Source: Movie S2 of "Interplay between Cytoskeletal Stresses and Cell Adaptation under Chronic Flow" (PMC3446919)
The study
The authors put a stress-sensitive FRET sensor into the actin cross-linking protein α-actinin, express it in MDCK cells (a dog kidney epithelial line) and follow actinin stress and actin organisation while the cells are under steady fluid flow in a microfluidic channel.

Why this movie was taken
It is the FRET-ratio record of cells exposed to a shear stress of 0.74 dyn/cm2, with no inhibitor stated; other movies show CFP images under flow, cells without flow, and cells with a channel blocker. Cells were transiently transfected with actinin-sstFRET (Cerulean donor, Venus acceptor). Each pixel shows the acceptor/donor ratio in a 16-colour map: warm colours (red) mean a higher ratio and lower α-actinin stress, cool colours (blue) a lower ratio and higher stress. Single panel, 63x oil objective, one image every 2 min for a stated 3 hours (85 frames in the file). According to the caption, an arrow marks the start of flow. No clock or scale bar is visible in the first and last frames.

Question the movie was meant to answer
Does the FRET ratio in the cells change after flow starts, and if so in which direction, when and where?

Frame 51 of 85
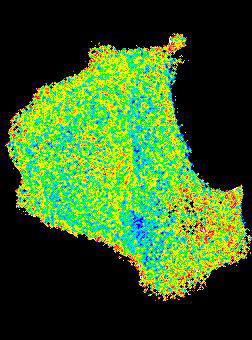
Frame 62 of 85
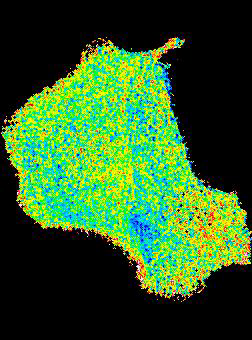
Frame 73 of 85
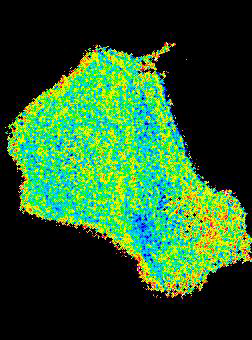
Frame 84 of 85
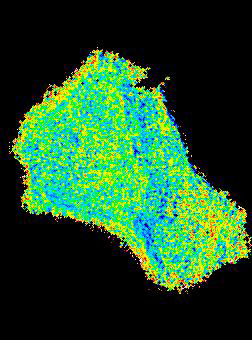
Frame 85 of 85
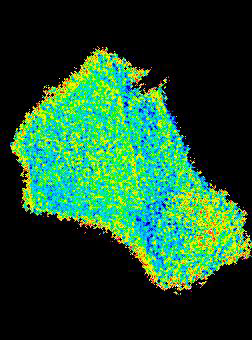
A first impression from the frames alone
The unloaded state does not last: α-actinin reloads late under continued flow, back to its starting level. Frames and notes: the mean ratio rises after the arrow, holds for about an hour, declines from about 100 min and ends near the first frames, although no end of flow is marked. Established: a lower ratio means more actinin stress. As I recall the source study, it describes a decrease in stress that reaches a minimum within tens of minutes and then saturates, so a full return would be a further phase. Inference: the rim and contact cables that appear while load is low may later recruit myosin and carry tension again. Venus bleaching could contribute, but the no-flow cell (Movie S4) falls by only about a third as much.

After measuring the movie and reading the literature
Late tension return contradicted by the paper's plot
In the one movie available, the colour signal for low protein tension in both cells fades back to about its starting level late in the flow, but the authors' own plot of one of these cells falls less than halfway, so the full return is more likely a drift in the ratio images than the cells tightening again, though the cause was not tested.

The question is whether α-actinin, unloaded by flow, becomes fully loaded again while flow continues. The tests that would decide it, raw Venus and Cerulean intensities, a tension-insensitive sensor, or late ROCK block, cannot be run from these files. What follows separates what is seen from what is inferred.

Seen: in 1 of 1 movies and 2 of 2 cells the colour signal returns. It rises around the flow arrow in frame 11, stays high for about an hour, then falls; in the upper cell the last ten frames equal the first ten (5.99 against 6.01, peak 6.81). The steep part begins near frame 60. The baseline is unsteady, since the ratio climbed before flow.

Seen: the paper's plot disagrees. Figure 2a shows the upper cell in this movie; I read its 85 points by eye. Movie and plot agree through frame 45 (r about 0.98) and share frame-to-frame noise even late (r about 0.8), so they come from one recording. But the plot gives back only 43-45% of its rise and levels near 1.10, while the movie falls almost five times as fast. All 9 cell regions tried diverge. The authors describe the smaller fall: 'stabilized or slightly decayed'.

Inferred: the extra fall is a global change in the ratio images. Within the upper cell it is the same size in dim and bright places, and the nuclear zone falls as much as cytoplasm although it had risen less. The rim, where new cables lie, gives back only 22%.

Against this reading: the fall is not uniform over both cells. The rim falls least, and the blue patch and strip beside the cell contact fall most, which tension on a contact cable could produce. In the lower cell dim areas fall more, as an offset error would give. Bleaching has a difficulty too: the Gd3+ movie at the same cadence is flat over its last 50 min, and the static cell falls a quarter as fast; illumination and expression may differ. An edge-weighted region in Figure 2a could also hide part of the fall.

Repeat is not testable. In Figure 3a another cell stays near plateau through flow and falls mainly after it stops; so 0 of 2 plotted uninhibited flow cells return during flow. Figure 4b shows a slow fall without flow. The Figure 2d image labelled 138 min looks like frames 43-45, so the figure does not show the late state.

Conclusion: the fall is visible, its modest part is already reported, and the full return is probably (about 65%) drift in the images. Its cause is untested.

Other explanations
1. Genuine re-tensioning (first reader), about 15%. For: peripheral and contact cables exist in S1 from about frames 25-30; the plot does decay somewhat; both cells fall; the strip and blue patch along the cell contact fall most; ROCK inhibition raises the ratio (Fig. S2). Against: cables precede the steep fall by about an hour; the upper rim, where most lie, gives back only 22%; the fall inside the upper cell is not cable-centred; Fig. 2a lacks it. 2. Venus bleaching (one form of the favoured reading). For: uniform fall in the upper cell; CFP mean steady then rising, 82.9 to 89.8 (display scaling unknown). Against: late onset; the Gd3+ movie, 86 frames at 2 min, is flat; it should also be in Fig. 2a unless corrected, and Methods mention no correction. 3. Background drift (another form). For: lower cell, dim pixels fall more, -1.14 against -0.71, r with 1/CFP -0.58 [-0.84,-0.31]. Against: no such dependence in the upper cell; the bright blue patch falls most. 4. A different ROI in Fig. 2a, about 15-20%: 9 of 9 cell ROIs diverge late, but an edge-weighted ROI is not excluded, since the rim stays high. 5. Shrinkage or loss from view: an area common to all frames still gives back 95%.

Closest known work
Nearest opened: PMC3446919 (source), same cell and signal; reports a slight decay under flow, 43-45% of the rise in Fig. 2a by my reading. Left as new would be only the full return, which that figure contradicts. PMC5864927 (opened by passages): actinin force sensor in astrocytes, ms shear pulses, slow recovery after the pulse; differs in cell, time scale and because flow stops. PMC3174563 (Rahimzadeh 2011) tried, not in the open collection. PMC5607329 (search abstract only): YFP acceptors are prone to bleaching and pH changes. PMC13535327 (abstract only): endothelial tractions under shear. Searches found no paper with full actinin reloading under steady flow.

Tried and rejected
Nine cell ROIs including fixed-area, first-outline, left-only and kymograph window (all diverge late from Fig. 2a); a box counting black pixels was discarded as meaningless. Lag between movie and plot (best lag zero). Frozen frames (none). Top-colour clipping (falls slightly). Background offset as sole cause (no brightness dependence in the upper cell, some in the lower). Equal bleaching in every movie (Gd3+ movie is flat). Outline matching of S1 to S2: one-to-one only early, so S1 (76 frames) cannot be used to rebuild the Venus signal late.

